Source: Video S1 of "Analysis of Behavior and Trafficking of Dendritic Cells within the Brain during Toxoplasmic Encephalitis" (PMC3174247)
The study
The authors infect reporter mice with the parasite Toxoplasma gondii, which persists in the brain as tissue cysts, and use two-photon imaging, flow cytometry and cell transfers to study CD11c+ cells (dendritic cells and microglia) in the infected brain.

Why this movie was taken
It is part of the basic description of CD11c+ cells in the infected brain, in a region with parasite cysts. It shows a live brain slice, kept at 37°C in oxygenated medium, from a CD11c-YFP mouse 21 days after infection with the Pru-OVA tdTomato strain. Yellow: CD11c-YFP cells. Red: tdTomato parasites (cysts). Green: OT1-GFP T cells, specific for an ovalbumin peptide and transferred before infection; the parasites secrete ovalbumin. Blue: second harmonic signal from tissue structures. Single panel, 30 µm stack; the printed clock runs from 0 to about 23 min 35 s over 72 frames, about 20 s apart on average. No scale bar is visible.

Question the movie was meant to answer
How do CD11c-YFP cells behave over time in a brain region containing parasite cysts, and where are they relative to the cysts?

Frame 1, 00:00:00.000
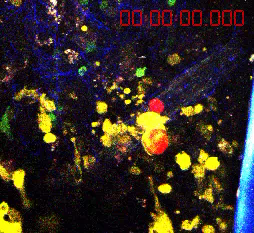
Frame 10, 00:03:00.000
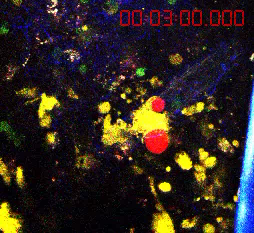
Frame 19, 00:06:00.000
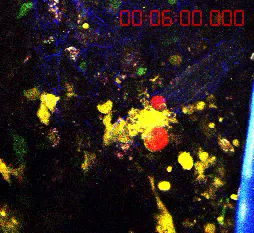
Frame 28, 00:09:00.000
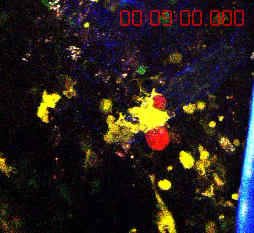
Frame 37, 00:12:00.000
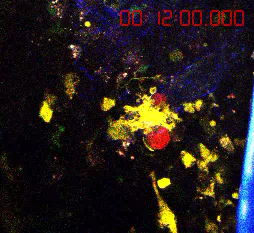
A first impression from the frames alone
Wrapping of the larger cyst may be quasi-periodic. Seen: extensive YFP cover peaks near 0:40, 6:40, about 12:00 and 18:40, with the cyst mostly bare between peaks. These four peaks are about six minutes apart. A further sweep at 22:00 to 22:20 comes early, after about three and a half minutes. The notes record repeats but not their timing. Inference: the mass may have an internal extension-retraction cycle, perhaps excitable actin or contractile dynamics or repeated local receptor signalling. Five events with one early cannot prove a rhythm, but one-way drift would not produce such a sequence.

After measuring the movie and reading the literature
Immune cell repeatedly wraps and uncovers parasite cyst
In one slice of infected mouse brain, a glowing immune-cell mass spread over one parasite cyst and pulled back five times in 24 minutes; the first four peaks are about six minutes apart, but the fifth came early and the timing of the whole record does not differ clearly from chance.

The rhythm does not pass the test it needs. When the wrapping events are shuffled in time, the six-minute peak in the whole record is no stronger than chance would give about one time in ten (p=0.10-0.12). A second cyst cannot be tested, because 0 of 4 other movies opened follows one over time.

What is solid is the wrapping. A bright CD11c-YFP mass sits between two cysts and five times throws a thin sheet over the larger one, then withdraws it. Cover rises from near nothing to 16-50% of the free disc and rim, peaking at frames 2, 21, 39, 57 and 68, with a sixth small event at 62. In 4 of 4 events whose start is recorded, the left rim is covered first. The sheets are curved crescents hugging the cyst. Fibre and empty tissue do not follow the events, although two other YFP regions do weakly (0.25). The third peak is two frames later than reported, and events 3 and 4 are partial.

The first four peaks are 19, 18 and 18 frames apart; the next gap is 11, or 5 and 6 if the small event counts. Frames 1-64 alone look strongly regular (p=0.002-0.004), but that window removes the events that spoil it; without the first event nothing is left (p=0.75-0.76). Rim-only shuffles favour a rhythm (p=0.016-0.040), face-only does not (0.74). Red-noise tests favour it, but that test has an 18% false-alarm rate, and also misses loose rhythms at least 40% of the time. So a strict clock across the movie is unlikely and a loose one is undecided. Minutes are nominal, since Methods and clock disagree.

A side lead failed as a general rule: small-cyst and large-cyst cover run opposite in frames 1-45 (r=-0.51, split chosen afterwards), but not overall (r=-0.15, p=0.19).

The authors already say the cells are 'scanning' and 'tightly wrapped' around cysts and count association; Figures 2 and 3 add no time course of cover. Reversible envelopment is known for reactive microglia on neurons, and minute-scale protrusion cycles for dendritic-cell podosomes. What is left as new is a count and timing for one mass on one cyst. Irregular scanning is the best account (inference); cause, receptor, cell type and number of cells are untested. Next: one to two hours, many cysts, faster volumes.

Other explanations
1. Loose intrinsic cycle of about 6 min (about 12%). For: 3 of 4 gaps are 18-19 frames; frames 1-64. Against: shuffle p=0.10 on the whole movie and 0.75 without event 1; 0 of 3 other margins and not the whole mass significant (p 0.12-0.28), so no cell-wide clock is shown, although their best lags (17-23) lie near 19.
2. Switching of effort between the two cysts (about 10%). For: frames 1-45, r=-0.51, lowest of 37 non-independent circular shifts; split chosen afterwards. Against: whole movie r=-0.15, p=0.19; frames 46-72 r=0.08, when the small cyst stays mostly covered while the large one is wrapped twice more.
3. Several cells taking turns (included in the irregular account; not resolvable in a saturated mass).
4. Drift, focus or display artefact (<3%). Against: drift and dimming are one-way, crescents hug the rim, fibre and empty tissue do not follow. For: two other YFP boxes correlate weakly (0.25).
5. Sheets leaving the 30 µm stack or falling between 6 µm planes (about 5% as main cause; could hide cover between peaks).

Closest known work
Nearest: PMC3174247 (source, opened): same movie, 'scanning' and 'tightly wrapped'. What is left as new is only the count and timing: 5 reversible wrappings of 1 cyst, left rim first in 4 of 4 recorded onsets.
PMC12782555 (opened, passages): reactive microglia in prion-infected acute slices partly or fully envelop neuron bodies, with frequent reversible transitions and occasional oscillation between two or three somas. Same: reversible envelopment in a diseased slice. Differs: neurons, 5-min frames, contacts of minutes to hours.
PMC3510238 (opened, passages): macrophages cluster on and pull at isolated Toxoplasma cysts in vitro; 10-min frames, cyst destruction, no cycle in the passages read.
PMC13117700 (opened, passages): macrophages on two opsonised microneedles extend, retract and switch between them; in vitro.
PMC10202956 (opened, passages): dendritic-cell podosomes protrude and retract over several minutes; similar timescale, structures about 1 µm.
PMC12111861 and PMC5783715 (abstracts only): actin waves in frustrated phagocytosis; microglia constantly extend and retract processes.

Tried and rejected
- Event-shuffle test over lags 8-29: p=0.10-0.12 all frames, 0.75-0.76 without event 1, 0.002-0.004 without the last events. Earlier narrower shuffles: rim 0.016-0.040, face 0.74.
- Red-noise p-values: false-alarm rate 18%, not taken at face value.
- Periodogram: global p=0.009 but best at 9.5 frames, not 19; could be a harmonic, not used as support.
- Fixed thresholds lose meaning as the slice dims; rescaled in a check.
- Whole-frame registration on blue gave zero shift despite drift.
- Cell-wide clock: not significant. Seesaw between cysts: only in a post hoc part.
- Replication: no suitable movie. Last search refused.

